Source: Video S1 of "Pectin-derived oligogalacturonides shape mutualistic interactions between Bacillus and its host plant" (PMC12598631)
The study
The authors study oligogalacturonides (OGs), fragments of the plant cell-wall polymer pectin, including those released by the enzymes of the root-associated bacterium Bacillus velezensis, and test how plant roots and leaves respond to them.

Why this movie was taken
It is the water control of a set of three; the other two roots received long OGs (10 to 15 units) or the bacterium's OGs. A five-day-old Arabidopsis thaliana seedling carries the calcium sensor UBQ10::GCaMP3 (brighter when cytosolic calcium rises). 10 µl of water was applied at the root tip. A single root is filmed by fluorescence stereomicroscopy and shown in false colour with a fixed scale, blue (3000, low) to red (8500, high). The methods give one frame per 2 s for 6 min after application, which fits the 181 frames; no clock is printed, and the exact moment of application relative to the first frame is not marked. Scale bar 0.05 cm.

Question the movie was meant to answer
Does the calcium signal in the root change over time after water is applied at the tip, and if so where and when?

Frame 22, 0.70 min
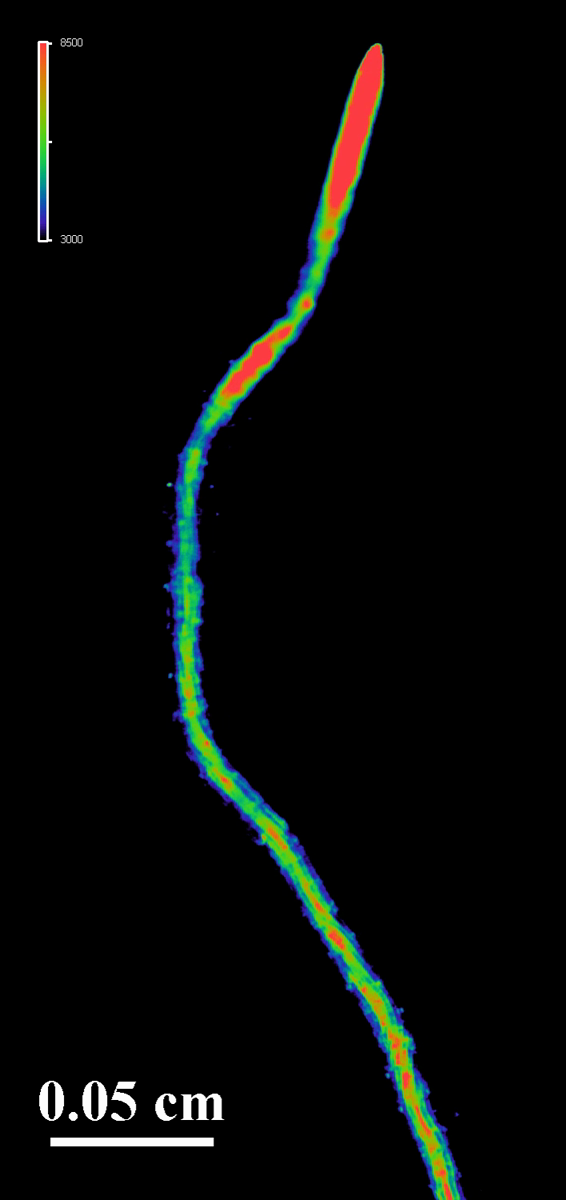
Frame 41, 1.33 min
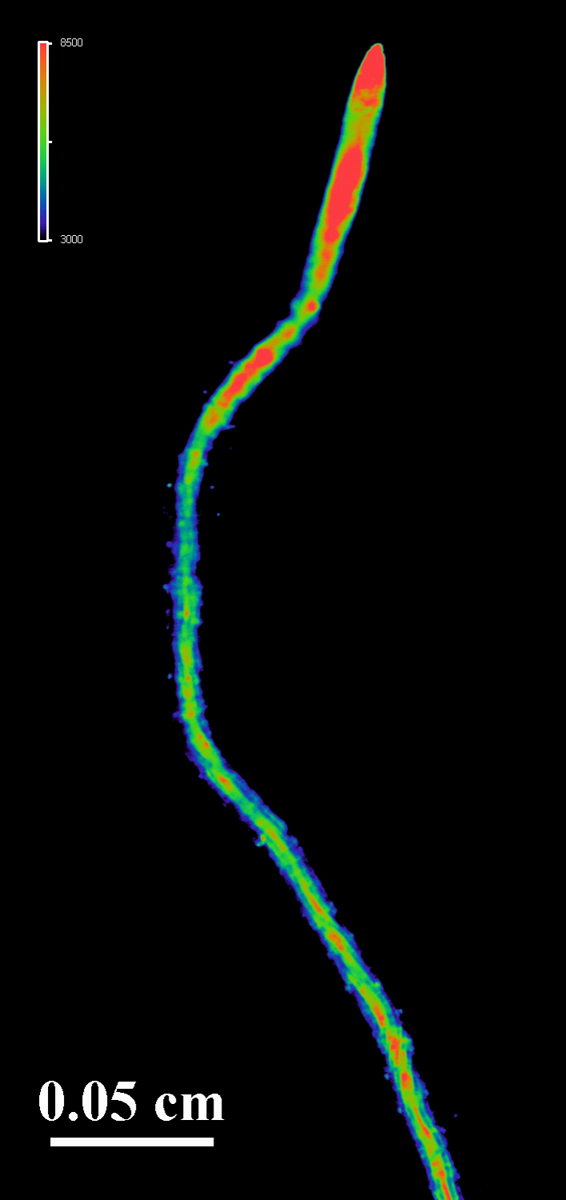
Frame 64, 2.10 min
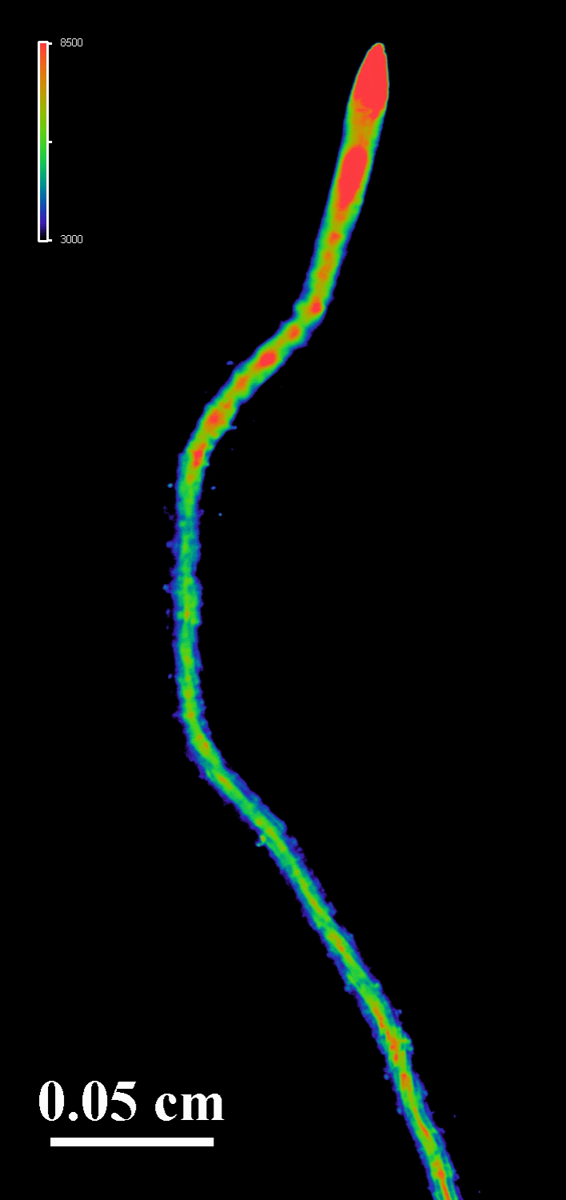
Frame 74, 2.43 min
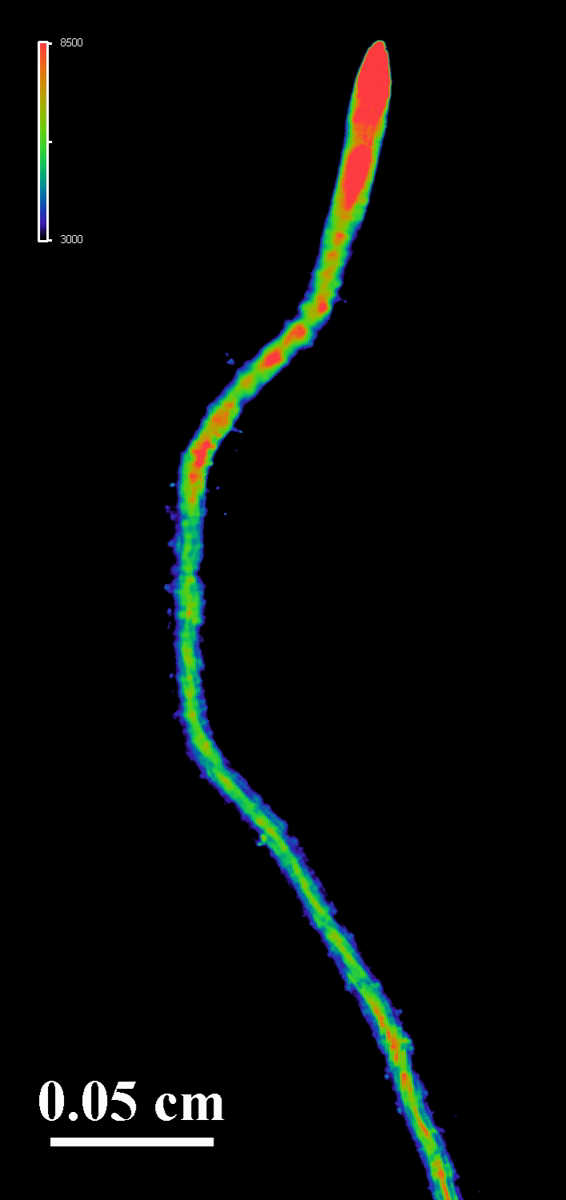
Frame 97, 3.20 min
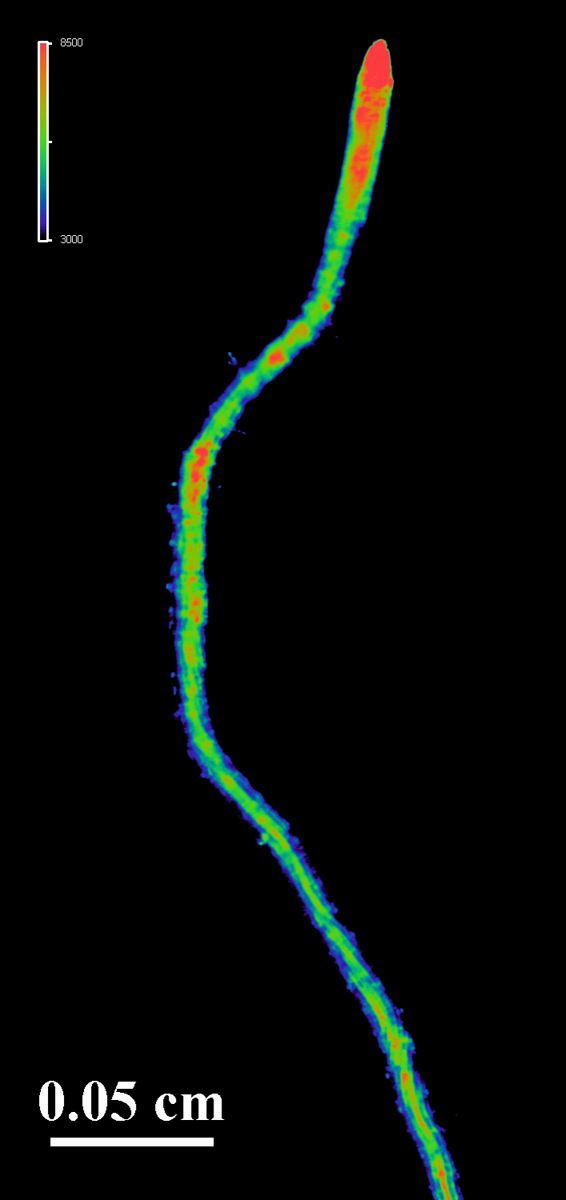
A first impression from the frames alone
The bend bulges sideways by tens of micrometres during the calcium response, as if the root tipward of it lengthens. Seen: the landmark spot at the first bend drifts sideways by roughly 60-80 µm (by eye) between about 0.5 and 4.4 min, faster around 2.1-2.9 min and then nearly stopping. The 1.05 mm spot moves less, the second bend hardly at all, and the apex by only about 20 µm. The motion is away from the line joining apex and second bend, so the path between them gets longer, roughly by a few percent. The notes compared short intervals and recorded only micrometre shifts. Inference: growth or hypo-osmotic swelling of the elongation zone, with the apex held by the droplet, would buckle the root this way. Capillary force or tilting out of plane could also do it. It matters twice: a mechanical change may drive the second calcium rises, and a fixed measuring region would lose the root.

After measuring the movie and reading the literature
Watered root shifts sideways in its drop
After water was put on one Arabidopsis root tip, the bend behind the tip slid sideways by about half a root width; the two roots given sugar-fragment drops moved even more, so the root is probably loosely held and shifting, and whether it also lengthened cannot be settled from this film.

Not testable here, and so open: what moves the root. There is no brightfield or depth view, no isotonic drop and no restrained root, and S1 is the only water-treated root.

The sideways shift is real in this one root. The first-bend spot moves about 64 um to the right between frame 22 and the end. Relative to the old root, which drifts by about 8 um, the bend moves 50-55 um, the 1.05 mm region 37-47, the second bend 18-25, root further back 5, and the apex about 19. The first reader's numbers hold, except that the second bend does move. Most of the motion falls before frame 88, with a fast slide at frames 62-76.

Whether the tip lengthens is uncertain. Apex distances to 5 of 5 landmarks 0.65 mm behind it grow by 9-38 um (median 17-20), but the gain to the first bend is only 7-10 um (4 landmarks, -8 to +13) and beyond it 4-7. In the mature root, 325 pairs of similar length give -11.7 to +4.5 um (5-95%), maximum 10.7. A true lengthening near the tip should appear at the bend too, so part of the larger figure is probably landmarks migrating with the calcium pattern. What remains, about 1%, could be growth, swelling, or a tilt flattening out. Some apparent gain comes before the bulge, and none after about frame 88.

Buckling against a held apex is poorly supported: the apex advances about 18 um roughly along its axis (inference). A simpler mechanism fits the other movies. The tip moves after the drop in 3 of 3 roots, by up to about 250 um net in S2 and S3, and landmarks outside the tip show no net lengthening there (median strain -0.4% and +0.3%). A bulge with a nearly still apex is seen in 0 of 2 others, which counts against all three sharing one cause. I put passive shifting of a loosely held root at about 60%.

Does motion drive the later calcium rises? The slide coincides with the rise 1.6 mm behind the tip, but the 1.3 mm rise began earlier and the first wave came before the bulge. One coincidence, untested.

The source passages, Fig. 3 and supplement do not mention movement, and its measuring region is little displaced. PMC7503278 already suggests that control-drop transients may come from touch, osmotic effects or poorly anchored roots. What is new is only the size and timing of the movement.

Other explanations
1. Growth or hypo-osmotic lengthening buckles a pinned tip (first reader), 0.15. For: median apex distances grow to all three landmark groups; the chord apex to second bend grows less (+10 um) than the chain, so some length goes into the bend; outline at 120-200 um widens from 101-111 to 120-129 um over frames 16-75, threshold-dependent. Against: the apex advances about 18 um along its own axis rather than being held (inference); the gain to the bend is only 7-10 um, against a null maximum of 10.7; gain stops by frame 76-88; apparent gain precedes most of the bulge.
2. Tilt or settling out of plane, 0.15 as main cause, and a likely contributor. A 14 degree tilt hides 3% of length (geometry). The tip outline becomes blunter after frame 41. Not excluded.
3. Refraction at the drop surface, 0.05. Could give tens of um; too small for 250 um in S2/S3.
4. Stage drift or decoding artefact, 0.05. Drift of about 8 um was subtracted; bend landmarks match at 0.86-0.98. Landmark migration with calcium does affect the length estimate (one saturated pair -30 um).
Motion driving later calcium rises: 1 coincidence in 1 root. The slide (frames 62-76) matches the rise 1.6 mm behind the tip (frames 64-70), but the 1.3 mm zone rose from frame 16 and plateaued by 52-64, and the first wave (frames 2-5) came before the bulge. Causation untested.

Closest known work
Nearest: PMC7503278 (passages opened). GCaMP3 roots on agarose; control MS solution alone raised calcium, and the authors suggest touch, hypo-osmotic effects, or roots 'not securely anchored to the agarose medium'. Left as new here: only the numbers, i.e. how far and when one water-treated root and two treated roots moved.
PMC10286661 (passages opened): GCaMP3, 3 ul drop at the root tip on gel; control touch response in aequorin roots; no displacement in the passages read.
PMC5066484 (passages opened): growing poplar roots buckle against a sensor; the growing/mature junction is the weak point. Hours and a rigid obstacle, not a drop.
PMC3120859 (passages opened): growth of a few mm/day, used for scale only.
PMC7570281 (abstract opening only): mechano-stimulated calcium in roots.

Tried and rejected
My first estimate of 18 +/- 3 um tip lengthening: weakened, because its error covered only the rear landmarks, landmarks scatter 9-38 um, and the gain to the bend is 7-10 um. Outline midline length as growth: rejected (fixed-row anchor, drift; S3 value of 17.8 um/min not reproduced by landmarks outside the tip). Kymograph shift chaining: rejected (features in the tip follow calcium). Steady growth throughout: no gain after about frame 88. Earlier S2 landmark chain was truncated and replaced by the strain test in a check. Literature search for droplet-driven root displacement found nothing relevant; weak evidence, titles and abstracts only.

